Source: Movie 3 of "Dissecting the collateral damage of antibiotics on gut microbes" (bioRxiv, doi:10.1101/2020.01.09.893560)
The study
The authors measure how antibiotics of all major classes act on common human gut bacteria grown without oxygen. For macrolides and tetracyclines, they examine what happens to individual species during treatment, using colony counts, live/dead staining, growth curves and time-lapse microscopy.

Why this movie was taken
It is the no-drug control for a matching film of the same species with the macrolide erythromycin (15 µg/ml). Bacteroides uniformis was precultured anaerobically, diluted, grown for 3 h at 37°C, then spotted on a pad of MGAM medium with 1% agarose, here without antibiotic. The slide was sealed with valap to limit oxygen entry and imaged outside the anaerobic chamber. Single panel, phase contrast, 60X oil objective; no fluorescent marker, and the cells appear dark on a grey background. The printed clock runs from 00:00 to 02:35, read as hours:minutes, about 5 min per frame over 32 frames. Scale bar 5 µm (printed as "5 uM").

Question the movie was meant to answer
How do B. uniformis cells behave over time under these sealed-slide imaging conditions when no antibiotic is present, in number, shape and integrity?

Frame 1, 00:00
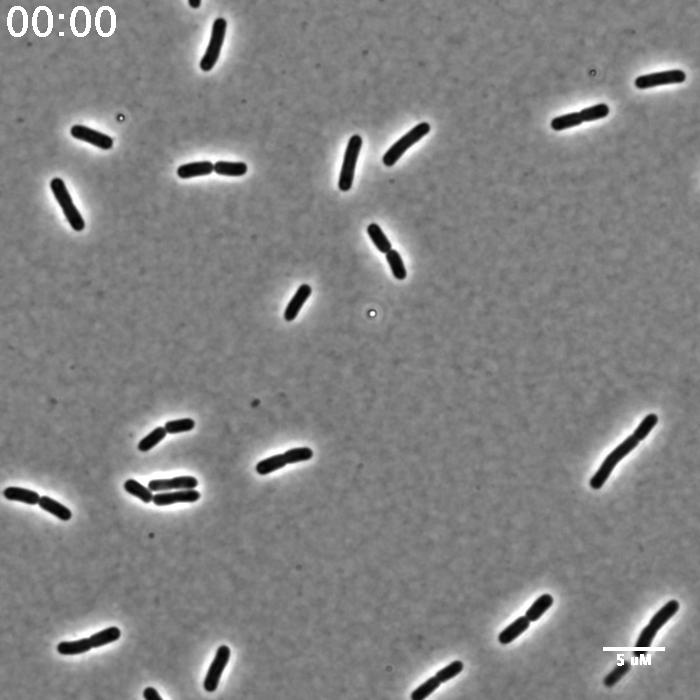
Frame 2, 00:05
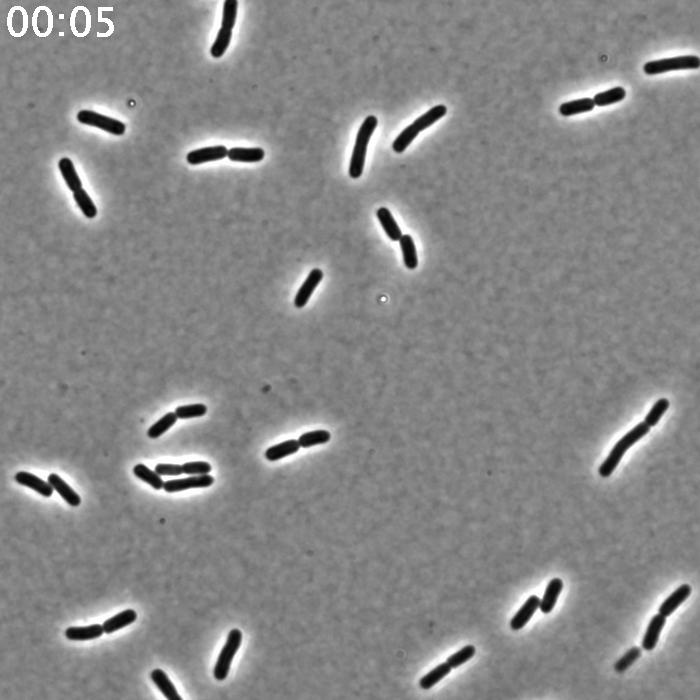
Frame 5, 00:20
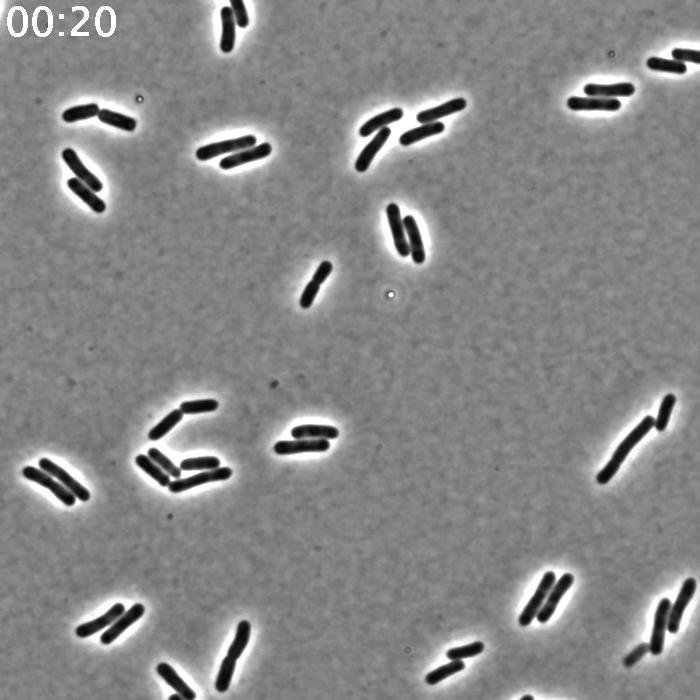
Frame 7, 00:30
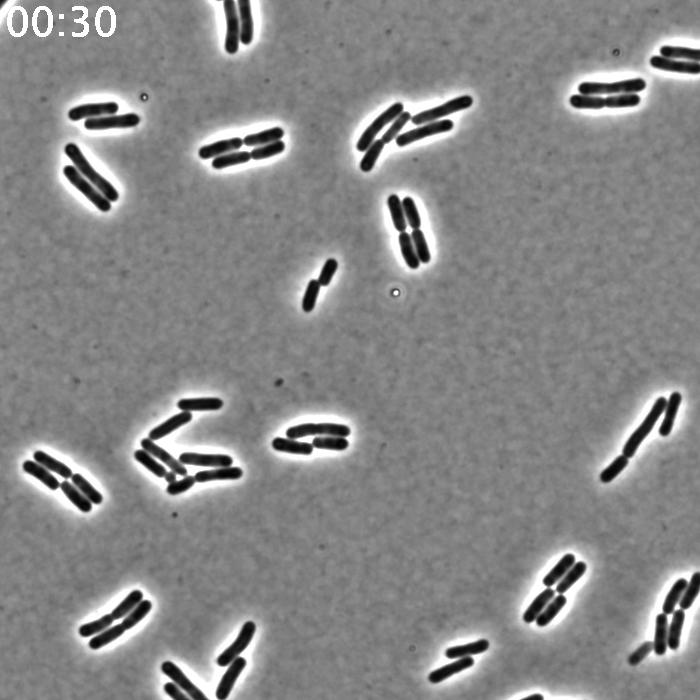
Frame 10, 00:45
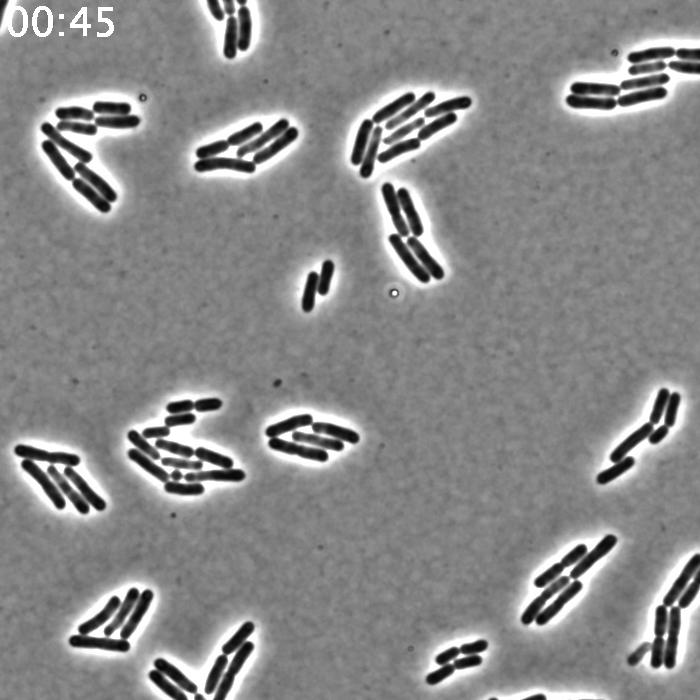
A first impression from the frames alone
A lineage keeps a slow cycle of about 40 minutes across three doublings beside siblings cycling at 25-30 minutes. Seen: the lone rod becomes two cells at about 00:30, four at 01:10 and eight at about 01:50, while founders such as the left-hand and lower-left groups go to eight cells by about 00:55. The descendants share the slow pace, so this is not a one-off lag. Inference: an inherited metabolic state, a slow genetic or phase variant (Bacteroides are known for invertible surface loci), lingering oxygen damage, or a local environmental effect on an isolated cell. Slow lineages could respond differently to bacteriostatic or bactericidal drugs.

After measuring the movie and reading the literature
Some gut bacteria families grow at half speed
In one untreated film of the gut bacterium Bacteroides uniformis, 4 of 15 measurable founder families, not just the lone central one, elongated at about half the speed of the others, and three of the four stayed slow for the 65-85 minutes they could be followed; why is unknown.

What cannot be settled comes first: there is one untreated B. uniformis film, no replicate, no subculture and no sequence, so the cause of what follows is untested.

What is seen is a slow class. The first reader saw one isolated founder dividing slowly. It does: two cells at 00:30, four by 01:00-01:10, eight between 01:40 and about 01:50. Counts depend on when a founder last divided, so I measured elongation. By length, 4 of 14 families grew at 0.75-0.80/h and 10 of 14 at 1.35-1.77/h, doubling in about 53 against 27 minutes. By area the same four were slowest among 15, but the gap was narrower: 0.71 to 1.02/h. The twofold contrast therefore rests on length. The slow cells divide about every 40 minutes, faster than they double in mass, and so shorten.

Slowness outlasts the founder in 3 of 3 families that could be followed to 01:05-01:25; the fourth touches a neighbour. Their later area rates were 0.56-0.75/h, against 1.25-1.54/h in five fast families. Single descendants were measured in one family only: two of four granddaughters for 25 minutes at about 0.9-1.0/h and two for 10 minutes at similar rates. That is faster than their founder, which speaks against a fixed rate.

Place is a poor explanation. A faster founder lay 5-16 um from each slow one, and isolated founders elsewhere were fast. Size and darkness did not track rate. Width is ambiguous: a coarse measure correlated with rate, a finer one did not separate the classes. Untreated B. vulgatus, Movie 1, gave no slow founder in 11, so the method does not create them; 4/15 against 0/11 is only p = 0.11. Erythromycin nearly stops growth in Movie 4; Movie 2 was not measured.

My preferred cause, inferred, is a temporary state brought from the overnight culture or from transfer to the slide, since cells had three hours of regrowth and a permanently slow class should have been diluted. The tight agreement of the four slow rates argues against this. A two-state switch and a mixed culture both remain open.

The paper says untreated cells 'kept growing rapidly'; Fig. 2 and Extended Data Figs 7-8 show no lineage rates. Inherited two-class growth is known from enteropathogenic E. coli. What is left as new is a description of this in one field of an untreated Bacteroides: modest, real, unexplained. No link to drug survival is shown.

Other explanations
(1) Inherited two-state switch or phase variant, about 20%. For: gap by length in 14 families, tight slow class, no clear recovery by area in two of three families. Against: partial acceleration in the bottom family; dilution argument; area gap is narrower. No marker or sequence, so untested.
(2) Mixed culture (second strain or contaminant), about 15%. For: a discrete half-speed class; one slow founder is unusually long with uneven divisions. Against: same rod form, no significant width difference (10.2 against 10.4 px, p = 0.26, only 4 slow families); it would be outgrown unless abundant. Not excluded.
(3) Local pad, contact or isolation effect, about 10%. Against: the nearest fast founder to each slow one is 8.7, 16.2, 4.8 and 9.0 um away (the 4.8 um one is the area-only 1.02/h family, the next is 10.2 um at 1.62/h); slow from the start. Sub-10 um surface damage is not excluded.
(4) Segmentation, focus or clock artefact, about 5%. Against: same frames for all; two measures agree on which four; Movie 1 gives one class by length. For: area slopes depend on threshold and overlap Movie 1's range near 0.9-1.0.
(5) Division phase or founder size. Not supported: slopes rather than counts differ; slow set includes the smallest and one of the largest founders; rate-size rho -0.14.

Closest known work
Nearest, opened in passages: PMC5295817, enteropathogenic E. coli after 3 h in activating medium forms two inherited growth-rate classes seen as colony sizes and single-cell generation times. Same: two classes, inherited. Different: another organism, only a slightly reduced rate, memory of tens of generations, known per switch. PMC12456302 (opened in passages): Microcolony-seq, inherited states over >20 generations reset at stationary phase. Abstracts only: PMC4557116, slow cells in isogenic populations carry stress and DNA-damage responses; PMC13352367, single-bacterium RNA-seq in B. thetaiotaomicron, expression not growth; PMC11963536, damage partitioning and persistence in bacteria. What is left as new: the description, in one field, of a roughly half-speed class in an untreated Bacteroides. Nine searches showed no Bacteroides counterpart; the search covers titles and abstracts only.

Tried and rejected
Cell counts alone (depend on division phase). First tracking filled the gap between the four central cells from 01:10 and falsely suggested acceleration; repeated without filling. Edge-cut and merged families dropped. The automatic 83-min value for the V-shaped pair came from label swapping after contact; its persistence is not testable. A coarse width measure correlated with rate (rho 0.70, p = 0.004), which would favour a distinct cell type; a subpixel profile comparing classes did not (p = 0.26), so width is unresolved rather than clearly equal. Phase darkness and founder size did not correlate with rate. Isolation as the cause was rejected.

